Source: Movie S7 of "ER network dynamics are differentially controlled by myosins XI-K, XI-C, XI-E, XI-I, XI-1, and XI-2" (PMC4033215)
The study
The authors transiently express motor-less tail domains of several class XI myosins, intended as dominant-negative inhibitors, in tobacco (Nicotiana tabacum) leaf epidermal pavement cells, and use persistency mapping to measure how static the endoplasmic reticulum (ER) is.

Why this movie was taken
It is the XI-K tail example in a set that also has a control and other tails. The cell co-expresses GFP-HDEL (ER marker, green) and the mRFP-XI-K tail; the tail is not shown. Confocal imaging of the outermost cortex, 3 days after infiltration, 50 frames in 80 s (about 1.6 s apart). Four panels labelled Original, Tubules, Cisternae, Punctae. Magenta is a computed mask, not a dye: ER elements of that class present for more than 23 s. It appears alone on black or over the green signal (overlap looks white). Tubules are skeletonized; cisternae are larger than 0.3 µm², punctae smaller. Scale bar 10 µm. No clock is printed; how the file's 129 frames map onto the 80 s is unsure.

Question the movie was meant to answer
Which parts of the ER move or change, and which stay in place, in a cell expressing the XI-K tail?

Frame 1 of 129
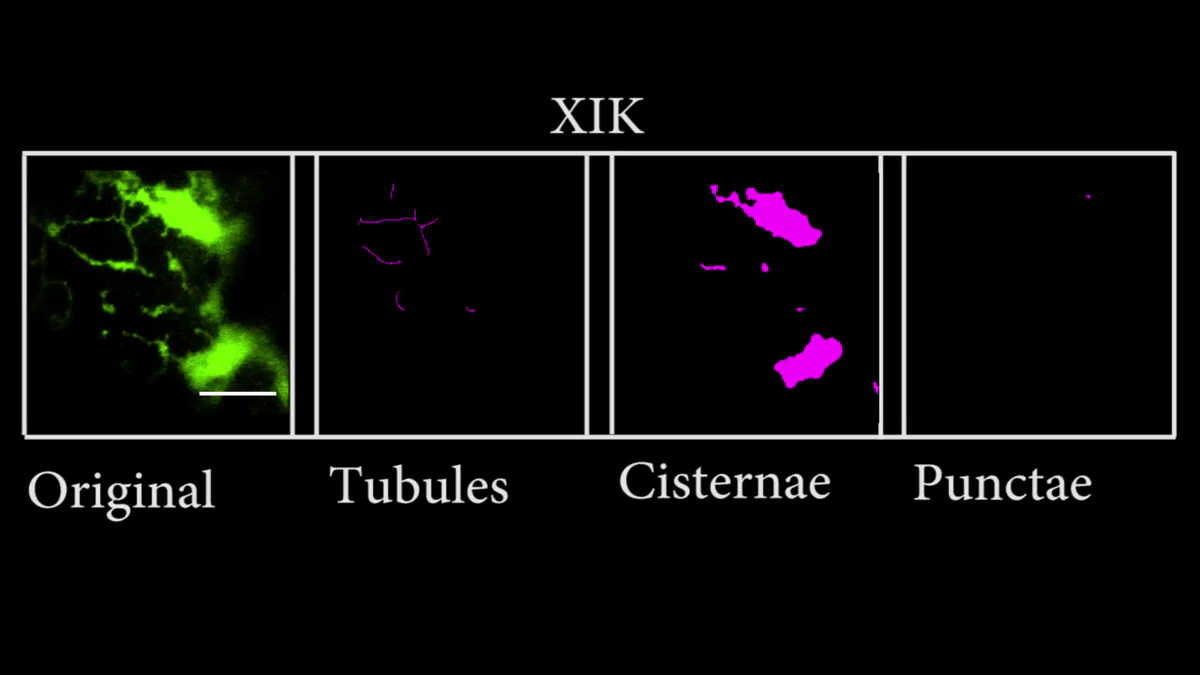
The cortical ER of a tobacco leaf pavement cell is one continuous membrane system, squeezed between the plasma membrane and the large vacuole. Its narrow tubules meet at three-way junctions and connect to flat cisternae, and GFP-HDEL, retained in the lumen, fills both. In plant cells generally, class XI myosins walking on actin drive most ER streaming and remodelling, so tubules grow, slide and fuse while cisternae open into tubules and re-form. A few sites stay put, probably where the ER is anchored to the plasma membrane. The XI-K tail lacks a motor and should compete with native myosin for cargo or partners; if it does, more membrane should stay in place.

At the start, this ER combines an open, incomplete tubule mesh with two broad, bright cisternal regions. Their hazy edges suggest thicker ER or cytoplasm extending out of focus, so they may not be purely flat sheets. The persistency masks, which summarise more than 23 s rather than this instant, mark the cores of both regions as static, along with a few much smaller cisternae, several tubule stretches, including a branched one, and only one punctum. Many other tubules and short fragments are unmarked, which could mean that they move or only that they are too faint or too unsteady to score. One frame cannot show movement, and without the control the tail's effect cannot be judged.

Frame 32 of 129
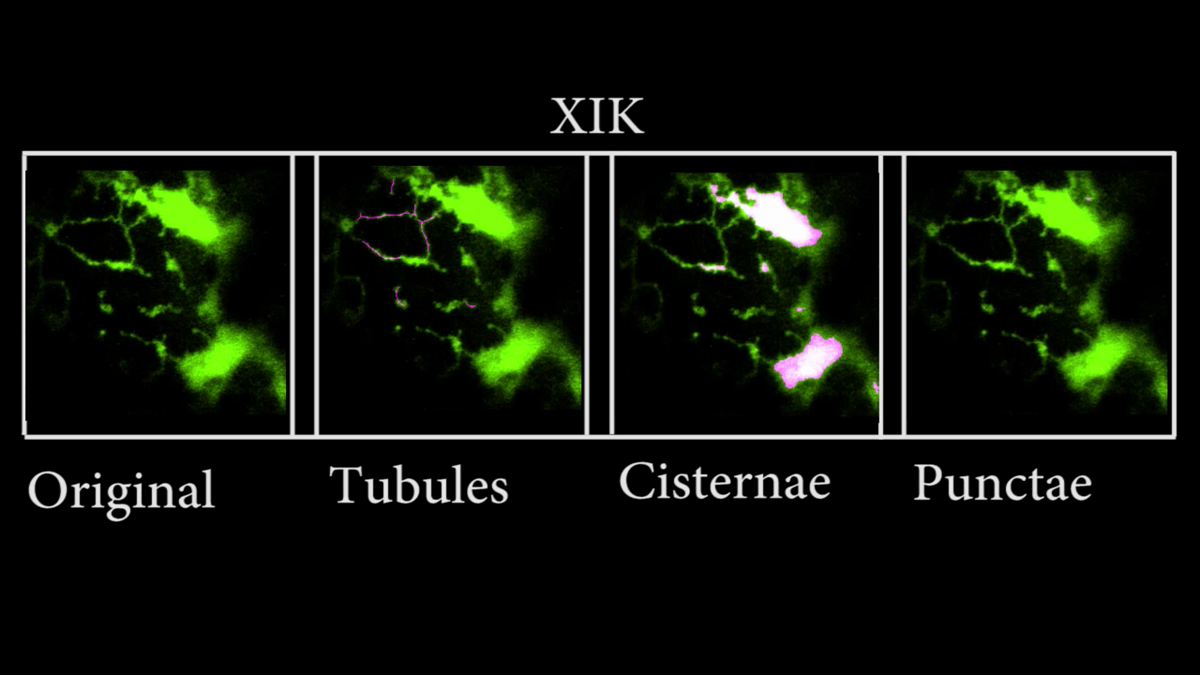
No biological time has passed yet: the ER image up to here is a held still of the first time point, so its unchanged polygon, three-way junctions and broad regions say nothing about stability. The masks now overlie GFP-HDEL, which is a change of display, not new ER arrest.

The overlay shows where persistence sits. The polygon's upper, right and lower tubules are largely scored as static, and a thickened stretch of the lower strand scores as a small cisterna, so tubule and sheet are parts of one stable strand. The compact little body beside the upper region also scores as a cisterna. The junction at the polygon's far end and the short strand leading into the lower broad region are mostly unmarked, perhaps because they shift slightly or are too faint to score. The lone punctum lies in dim ER beside the upper region, so it need not be a separate body.

Anchorage or reduced myosin pulling could hold the marked mesh. Persistence shows only that ER stays in place; in plant ER, flow inside the network is relatively insensitive to treatments that interfere with myosin XI-K (PMC5853952), so lumenal proteins and membrane may still move through it.

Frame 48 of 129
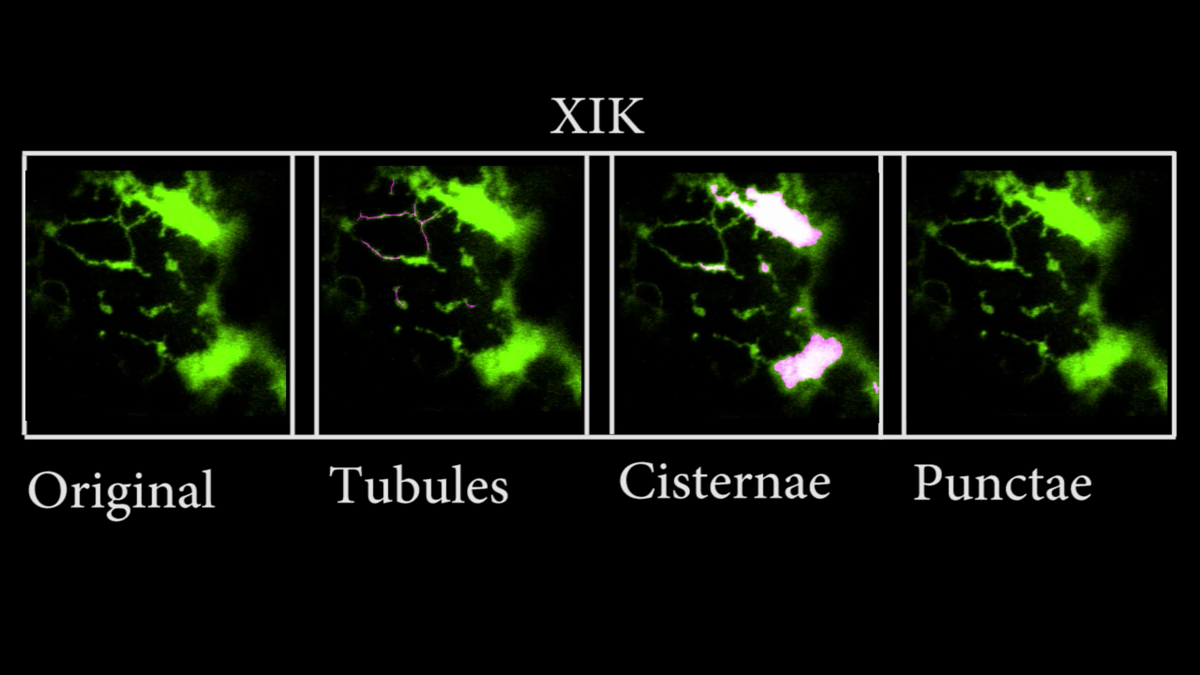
The ER mesh holds its layout over this first real interval, about 13 s: the polygon's tubules and three-way junctions neither slide nor fuse, and no new polygon forms. The free ends, both on the polygon's lower strand and on the short strand leading to the lower broad region, neither grow out nor find partners, although they may continue below the focal plane. This fits weak pulling on this stretch of membrane, whether from tail interference or from anchorage, and the movie cannot separate the two.

Several unmarked pieces also remain in place, including the isolated dot and the short strand. A missing mask therefore does not mean that ER is mobile, so faintness or slight shifts probably keep some ER from scoring.

The change comes at the very end. Dim ER at the cell's far side roughly doubles in GFP-HDEL signal, and a faint thread appears across it, pointing toward the gap between the far ER and the short strand. ER membrane is probably being drawn in there, though a thread rising into focus would look the same. The small body beside the upper region keeps its trailing tubule. The masks are unchanged.

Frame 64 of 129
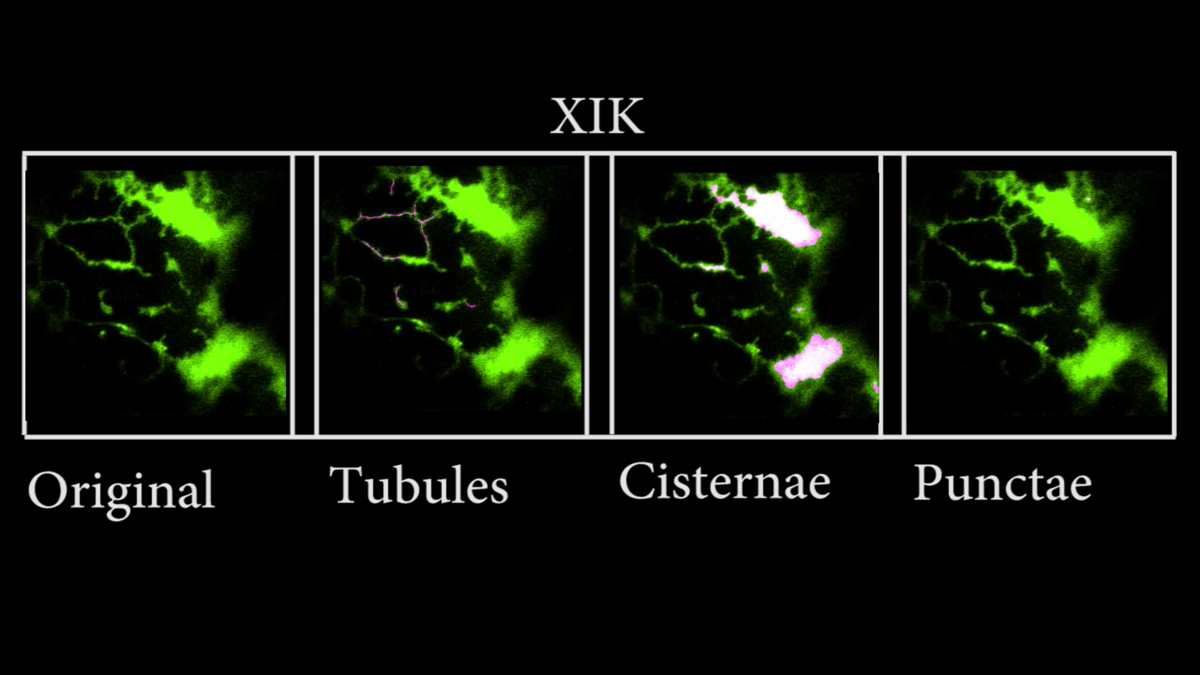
The ER sends out a new tubule here, the clearest remodelling so far. A thin tubule extends from the dim ER at the cell's far side, crosses the gap at about 1 µm/s and, near the isolated dot, reaches the free end of the short strand leading to the lower broad region. It does not clearly join that end: its front lies over and beside the strand, so contact or fusion is unresolved. The front then thickens into a bright swelling that advances more slowly, at about 0.3 µm/s, the usual pace of remodelling reported for plant ER, where streaming reaches 1.35 µm/s (PMC7094074). GFP-HDEL along this path keeps rising, so ER membrane and lumen are probably being drawn forward with the front.

Residual myosin pulling on actin is a likely cause, since even the fast phase is within the range of actomyosin movement, though microtubule-linked growth or passive drag by streaming cytoplasm could contribute. The stepwise advance favours growth or sliding over a tubule rising into focus.

The large polygon and the small bodies stay put meanwhile, so mobile and static ER coexist close together in this cell. The newcomer carries no persistence mask, but the masks are one fixed summary and cannot date an arrival.

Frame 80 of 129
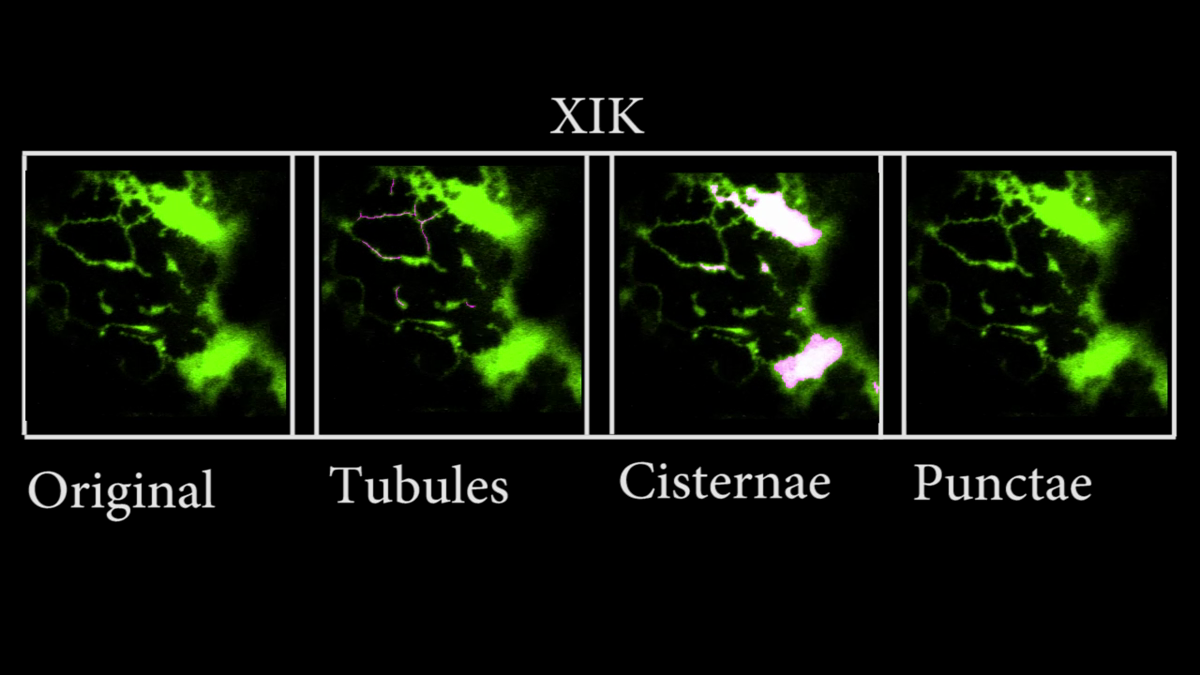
The newly arrived tubule keeps advancing and slides past the short old strand instead of joining it end to end. Its bright swelling moves toward the lower broad region at 0.3–0.4 µm/s for the first 6 s or so, then slows to roughly a third of that and draws out into a slender taper. The tubule and the old strand separate into two roughly parallel threads, which suggests that they had overlapped or adhered without lasting fusion there.

Because the swelling travels with the tubule's leading end, it is probably ER membrane and lumen gathered near a growing tip. Residual myosin pulling could drive this, as could microtubule-linked growth or cytoplasmic drag. Either way, the ER can still move in this cell.

Behind the front, the tubule sags until it touches the isolated dot, giving a kinked course where it had been nearly straight. The dot itself does not move, so it probably marks a fixed piece of ER that catches the passing tubule.

The polygon and the small bodies beside it hold their places. The perforated edge of the upper broad region, however, keeps changing the outline of its gaps, so some remodelling continues beside a static core.

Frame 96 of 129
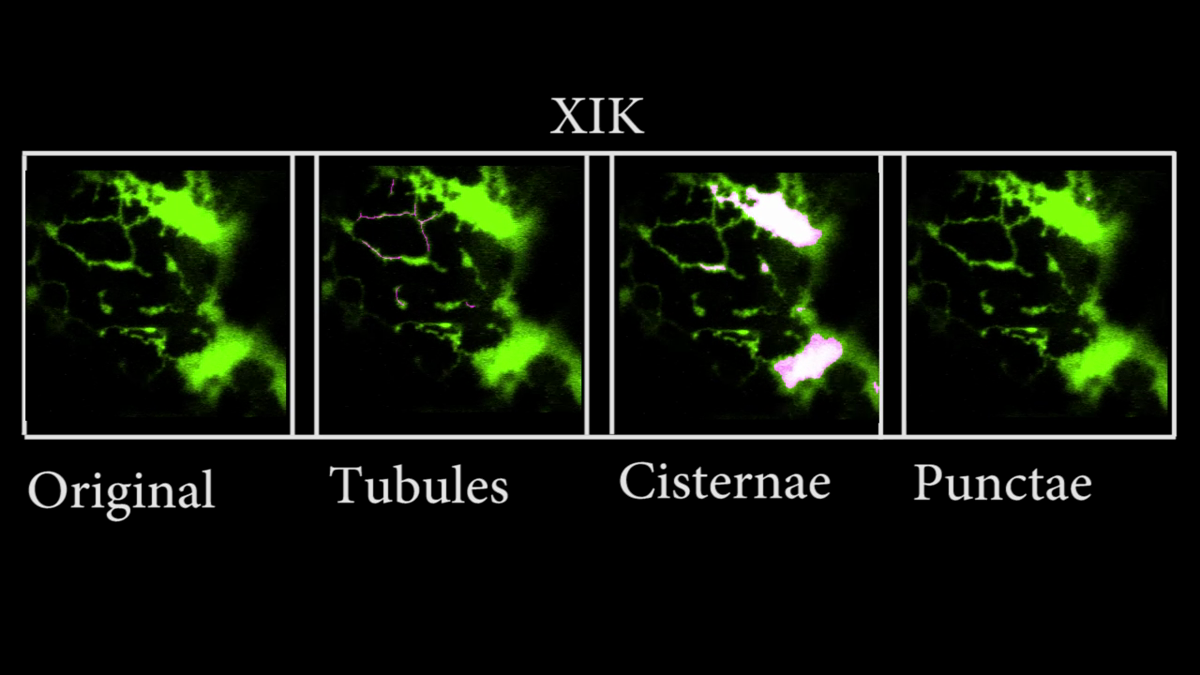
The new tubule runs into the old strand and stops. Its taper bends toward the spur on the old strand's junction early in the interval and then appears continuous with it, while the bright swelling holds almost still behind. The junction shifts toward the tubule by roughly half a micrometre or less, the old strand becomes wavy, and its free end comes to lie against the tubule, so the two threads now enclose a narrow loop. This looks like contact that transmits a little tension, and perhaps fusion, but a shared lumen cannot be resolved. GFP-HDEL no longer builds up along the tubule, so delivery of ER to this site has probably ended. The pull may have lapsed, or the tip may be held by the junction.

The polygon makes a small change of its own: late in the interval a bud about half a micrometre long appears on its lower strand, where none was visible before. It could be a new tubule beginning to grow.

The hazy margin of the lower region grows slowly brighter, through thickening ER or cytoplasm or a slight focus change.

A tubule can thus switch from mobile to stationary while the XI-K tail is present throughout, so stillness alone does not prove inhibition.

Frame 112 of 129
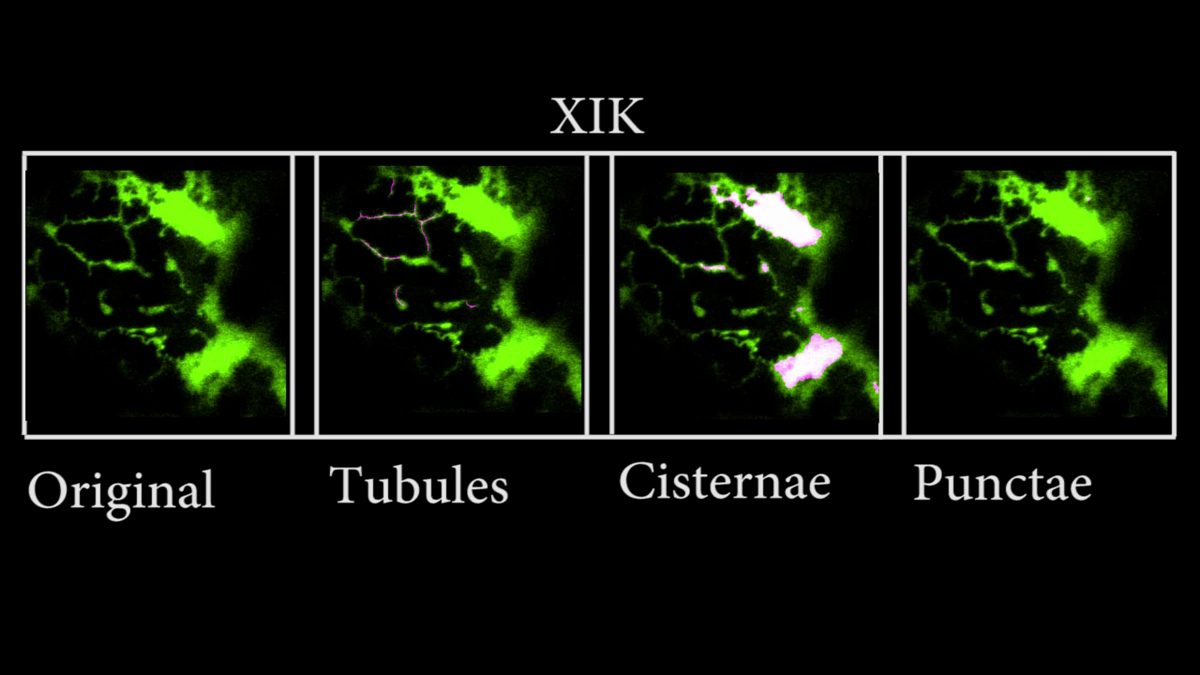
The new tubule's pause continues: its swelling stays beside the old strand's junction, with no clear advance, while the slender taper linking it to the junction's spur dims. Its front stretch becomes more wavy and beaded, mostly by the middle of the interval, and lies closer to the old strand. This probably means less tension along the tubule, as if pulling at the tip has lapsed while the membrane remains held or adhered there. GFP-HDEL pooling unevenly in the lumen could also give the beaded look.

The isolated dot loses about half of its brightness within a few seconds, after the tubule has come to rest on it, and stays dim. If their lumens have joined, its GFP-HDEL may have spread into the tubule; a small move out of focus would look similar.

The bud on the polygon's lower strand grows into a short tubule of a little over 1 µm, at well under 0.1 µm/s, and meets no partner. This is slower than the new tubule's advance, and its driver is unknown.

The polygon's own tubules and junctions stay in place. Remodelling is thus local and slow here, compatible with weakened myosin pulling or with anchorage.

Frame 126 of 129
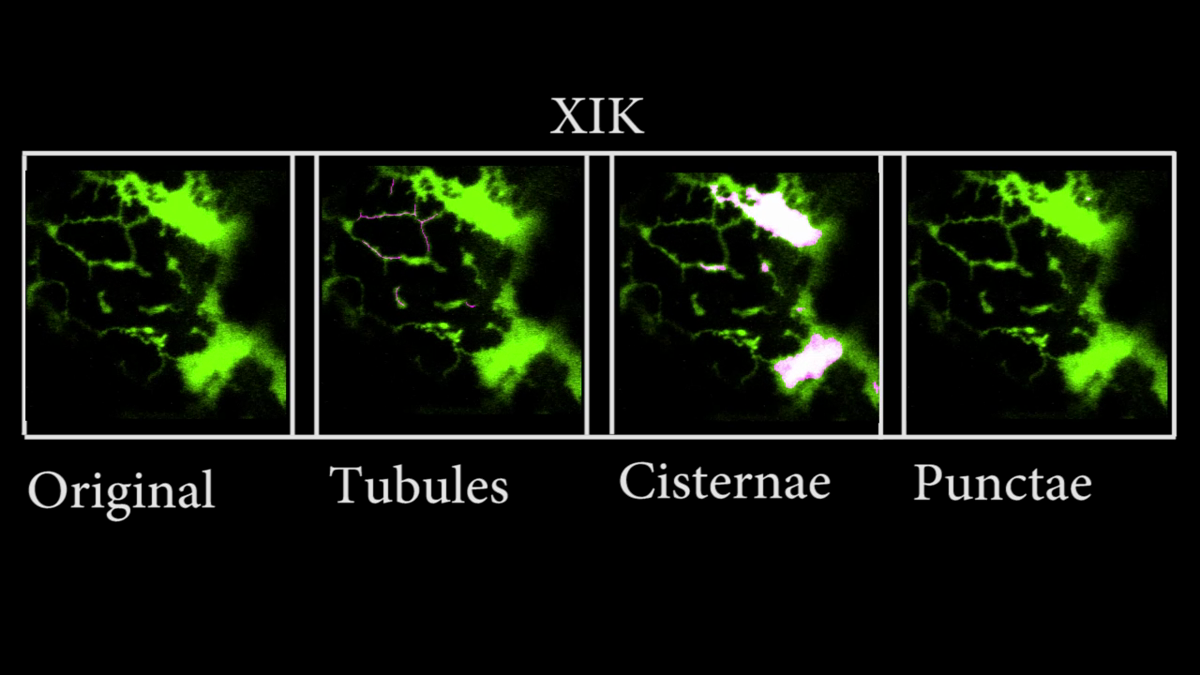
The ER is now close to a standstill. The new tubule does not advance: its beaded front stays packed against the old strand near the junction, and the two draw together into a slightly more compact tangle. Slack membrane held by adhesion could produce this, and lasting contact might allow fusion, but a continuous lumen cannot be resolved. If pulling has lapsed there, no new burst replaces it. The isolated dot remains dim.

The short branch on the polygon's lower strand nearly stops too, at about 1.5 µm or less, still without a partner.

The hooked projection on the lower broad region varies between a hook and a small bead without growing into a tubule, so its changes may partly reflect focus or flicker.

The polygon, its junctions and the small bodies again keep their places. Over the movie, this cell thus combines a persistent ER framework with one fast tubule advance and one slow, short outgrowth. That is compatible with partial inhibition of myosin pulling by the XI-K tail but does not show it, because anchorage or a naturally quiet patch of cortex could explain the static parts.

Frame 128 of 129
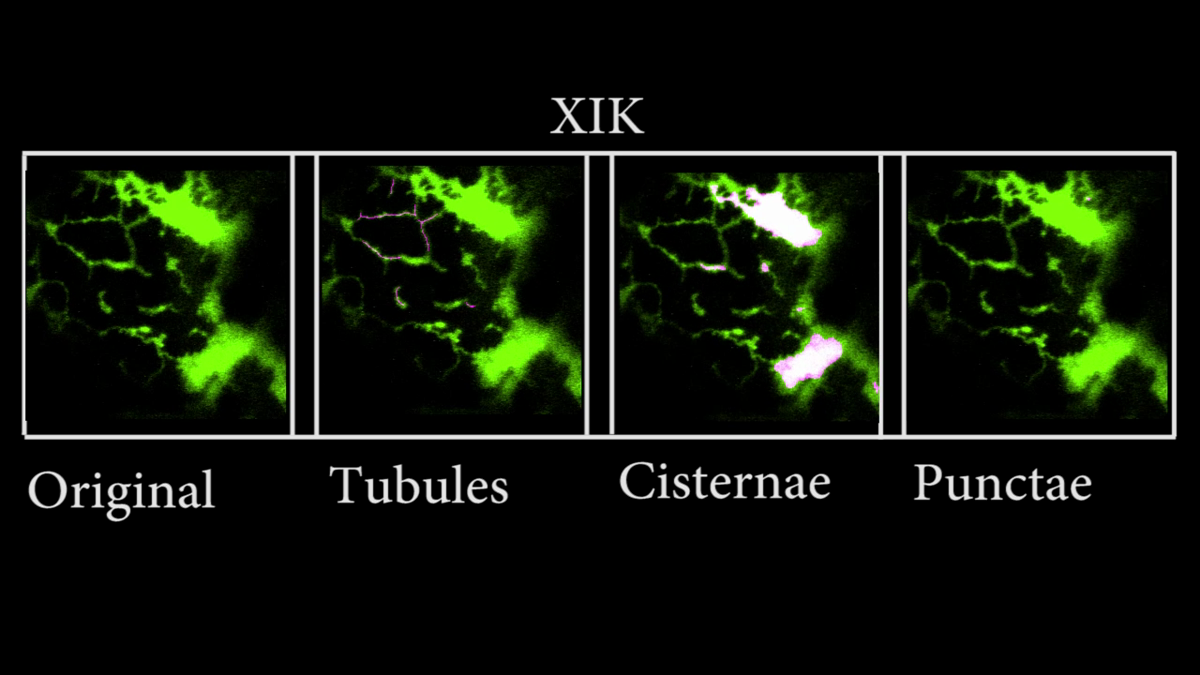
The ER shows no clear remodelling over this very short interval, a single imaging step of about 1.6 s. The new tubule's bright front stays against the old strand; it may draw back by up to half a micrometre, but one step cannot separate a slight recoil from flicker. The beads between the two threads give no fresh sign of fusion or of renewed pulling. The hooked projection on the lower broad region is drawn as an arch but does not lengthen, which supports reading its changes as focus or signal noise rather than growth.

The polygon and its three-way junctions hold to the end, and the short branch on its lower strand is still there. This cell's mostly static ER, with one burst of tubule advance and one slow outgrowth, fits partial inhibition of myosin pulling by the XI-K tail, but does not show it. Anchorage, or a naturally quiet patch of cortex, remains possible.

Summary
The cortical ER of this pavement cell is a network of tubules and cisternae filled with GFP-HDEL. In plant cells, class XI myosins on actin largely drive its remodelling, and the XI-K tail is intended to compete with them. Frames 1 to 31 hold the first image, and the time course runs from frame 32 to 128 (about 77 s, each image shown twice). Throughout it the large polygon, its three-way junctions, the thickened lower strand and the cores of two broad regions kept their places. From about frame 48 (13 s), one thin tubule shot out of dim ER at about 1 µm/s, then advanced at 0.3–0.4 µm/s behind a bright swelling, sliding along a short old strand toward the lower broad region. It slowed by frame 80 (38 s) and stopped against the old strand's junction between frames 80 and 96 (38–51 s). By frame 112 (64 s) its front was wavy and beaded, and it ended tangled with the strand. An isolated dot that it had touched lost about half its signal (frames 96 to 106). From about frame 92 (48 s) a short branch grew slowly from the polygon's lower strand. The hazy margins brightened gradually, partly perhaps through focus. Residual myosin pulling probably moved the tubule, but microtubule-linked growth or cytoplasmic drag could have done so.

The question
This movie answers it largely. The polygon, its junctions, the small cisterna on its lower strand and both broad cores stay in place (compare frames 32, 80 and 128), and the masks agree for most of them. One tubule advances (frames 48 to 80), then stalls and beads (frames 80 to 128), a branch of just over 1 µm sprouts (frames 92 to 120), and the edges of the broad regions reshape. The masks are a single fixed summary: some stationary ER, such as the old strand's junction, goes unscored, and flow inside the bright cores would be hidden. The control cell (Movie S1) looks very different: images 24 s apart share about a third of their ER area there, against more than four-fifths here, and persistent cisternae cover under 1 µm² there, against about 80 µm² here. More persistent cisternae are also reported as characteristic of interference with XI-K (PMC5853952). So the stillness is unusual next to that control, but these are single cells, and the big bright regions inflate both numbers. Anchorage or a quiet patch of cortex is not excluded.

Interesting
The advancing tubule carries a bright swelling near its tip (frames 54 to 80), and signal along its path more than doubles until it stalls. Lumen and membrane may be pushed or drawn forward with the growing end. The movement is clear, the cause unsure. Latrunculin but not oryzalin raises ER persistency in plant cells (PMC5853952), which favours actin in general; imaging actin and microtubules together, with these drugs, would separate the drivers of this tubule.

The tubule meets the old strand's junction and rests on the isolated dot, which then fades (frames 82 to 106). Fusion could let the dot's GFP-HDEL spread into the tubule, or the dot may have left the focal plane. The fading is clear, fusion is unresolved. Photoactivating a lumenal marker in one tubule would show whether it enters the other, and disrupting RHD3, an ER fusion GTPase, would test dependence.

A small cisterna persists within the polygon's lower strand while a branch grows from the same strand and a tubule moves nearby. It could mark an ER–plasma membrane anchor. Its persistence is clear, the anchor speculative. Co-expressing VAP27 or NET3C, known contact-site proteins, and tugging the ER with optical tweezers would test this.

